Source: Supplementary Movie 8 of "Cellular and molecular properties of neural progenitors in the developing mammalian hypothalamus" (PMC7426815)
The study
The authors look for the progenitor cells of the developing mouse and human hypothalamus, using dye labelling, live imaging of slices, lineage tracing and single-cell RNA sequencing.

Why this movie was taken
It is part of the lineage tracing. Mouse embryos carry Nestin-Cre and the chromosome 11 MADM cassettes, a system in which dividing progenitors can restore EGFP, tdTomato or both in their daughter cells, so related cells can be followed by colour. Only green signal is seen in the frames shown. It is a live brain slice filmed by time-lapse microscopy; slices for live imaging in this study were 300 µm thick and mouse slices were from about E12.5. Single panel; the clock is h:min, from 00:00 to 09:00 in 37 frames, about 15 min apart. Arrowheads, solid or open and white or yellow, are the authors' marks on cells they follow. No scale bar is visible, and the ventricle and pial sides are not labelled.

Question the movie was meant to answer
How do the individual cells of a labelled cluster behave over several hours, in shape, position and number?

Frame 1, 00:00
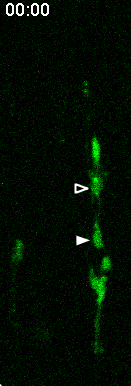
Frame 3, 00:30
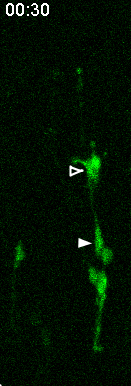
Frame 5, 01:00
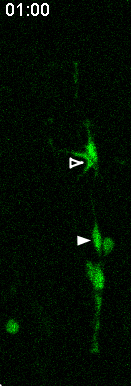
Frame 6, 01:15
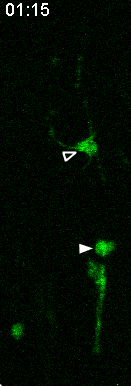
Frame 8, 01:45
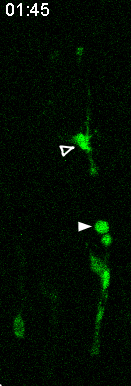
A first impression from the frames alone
A progenitor away from the ventricle drops inward before rounding, then moves outward while round and divides. Seen: at 00:00 the solid-arrowhead cell lies more than a body length outward of the companion. By 01:15 the two are side by side. The cell then passes outward again as a sphere and cleaves at 03:00. The companion keeps a nearly constant distance from the distant spot, so the solid-arrowhead cell is probably the one making the excursion; my early notes instead had the companion edging outward. Established: interkinetic movement is described for ventricular cells, and outer radial glia translocate outward just before dividing. Inference: this cell may make a small two-way excursion within the mantle, going inward before rounding and outward during it. It could be the mantle-zone radial glia-like type rather than a process-free intermediate progenitor.

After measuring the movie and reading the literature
Inward dip before division is small and unrepeated
In one filmed brain slice, a dividing progenitor seems to drop inward and then move outward, but over half of that drop is its neighbour moving out and part of the rest is the cell rounding up, while the outward move is the jump the authors already describe.

Two limits come first. Tissue drift at the marked cell's own level could not be measured: windows beside it gave no outward motion above the null. And the cause was not tested, since there is no nuclear marker, no depth data and no inhibitor. What follows concerns one cell.

The first reader saw a progenitor away from the ventricle drop to the level of a round neighbour, then climb outward as a sphere and divide. The relative geometry is real: the gap goes from 27 px to -3 px at 01:15 and back to about 30 px at cleavage. The signal ratio, 1.5 to 2.1 throughout, argues against an identity swap.

The reason given for which cell moved fails. The 'distant fixed spot' travels about 46 px outward in three hours and the companion 39 px, so their steady separation reflects shared motion. Faint features at several other levels also move outward and level off near frames 20-22. The ventricular end of the column stays put.

Measured from that end, the marked cell hardly moves for an hour. It is lower in a single frame, 01:15, by about 9.5 px (about 8 um, scale by eye). In that frame the spindle becomes a sphere: the outer edge drops 13 px and the inner edge 6 px. Rounding therefore explains part of the dip, not all of it.

One part survives. Against mantle landmarks the cell loses 22-32 px before rounding and regains 22-35 px afterwards. It is not simply carried by tissue. A cell held on its inner side and released at rounding would do this, but that is inference; depth motion in a maximum projection could mimic it.

The outward phase is known. The authors call this cell hmRG and report translocation before division, mean 38.4 um, n = 48. Here it rises 55 px, about 44 um, from the ventricular end, or 34 px, about 27 um, relative to the companion. Cortical outer radial glia do the same.

No other hmRG cell repeats the excursion: 0 of 2 tracked and, by eye, 0 of 5 in Movie 7. Speaking against me, one mantle progenitor in Movie 5 moves about 11 px down and 8 px back by division, with direction unlabelled.

I conclude that the outward move is in the source paper. The inward move is probably a matter of reference and rounding (about 60%); a small real two-stroke movement remains possible at about 12%.

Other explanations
1. Real two-way excursion of the cell in the tissue frame: about 15%. For: loses then regains ground against every mantle landmark tried; inner edge moves in 6 px; possible likeness in Movie 5. Against: against the ventricular end it is one frame, with rounding; 0 of 2 tracked hmRG cells repeat it.
2. Companion migrates outward by itself, with no tissue drift at this level; marked cell still until rounding: about 20%. For: the own-level windows show no outward drift. Against: it moves with the spot and levels off at a similar time.
3. Identity swap at 01:15-01:30: under 5%; signal and size order kept.
4. Depth motion or tilt in a maximum projection: cannot be excluded and may add to any of these.

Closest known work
Nearest: PMC7426815 (source, opened). Same cell type, same outward move before division. Left over: a one-cell loss of ground before rounding, unproven.
PMC6710321 (opened): review of bRG mitotic somal translocation toward the pia; same outward phase, cortex.
PMC7467727 (opened): human oRG 'jump and divide'; same outward phase; no inward phase in passages read.
PMC2398773 (opened): cortical basal progenitors retract the apical process before mitosis; bears on the tether idea; different cell type.
PMC5931692 (not opened, abstract opening only): apical G2 movement and elastic basal return in ventricular progenitors; different location.

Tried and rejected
Distant spot as fixed landmark: rejected, it moves about 46 px. Identity swap: rejected on signal. Whole-frame drift: rejected, the ventricular end stays put. One rigid mantle shift: not enough, the marked cell departs from it. Rounding alone: not enough, the inner edge moves 6 px. Drift at the cell's own level: attempted, inconclusive. First automatic edge measure merged with cells below and was replaced by the companion-subtracted one. Automatic spot tracking after frame 15 jumped to another cell and was not used. Four literature searches on the movement found no in-then-out case in non-ventricular progenitors; not exhaustive.

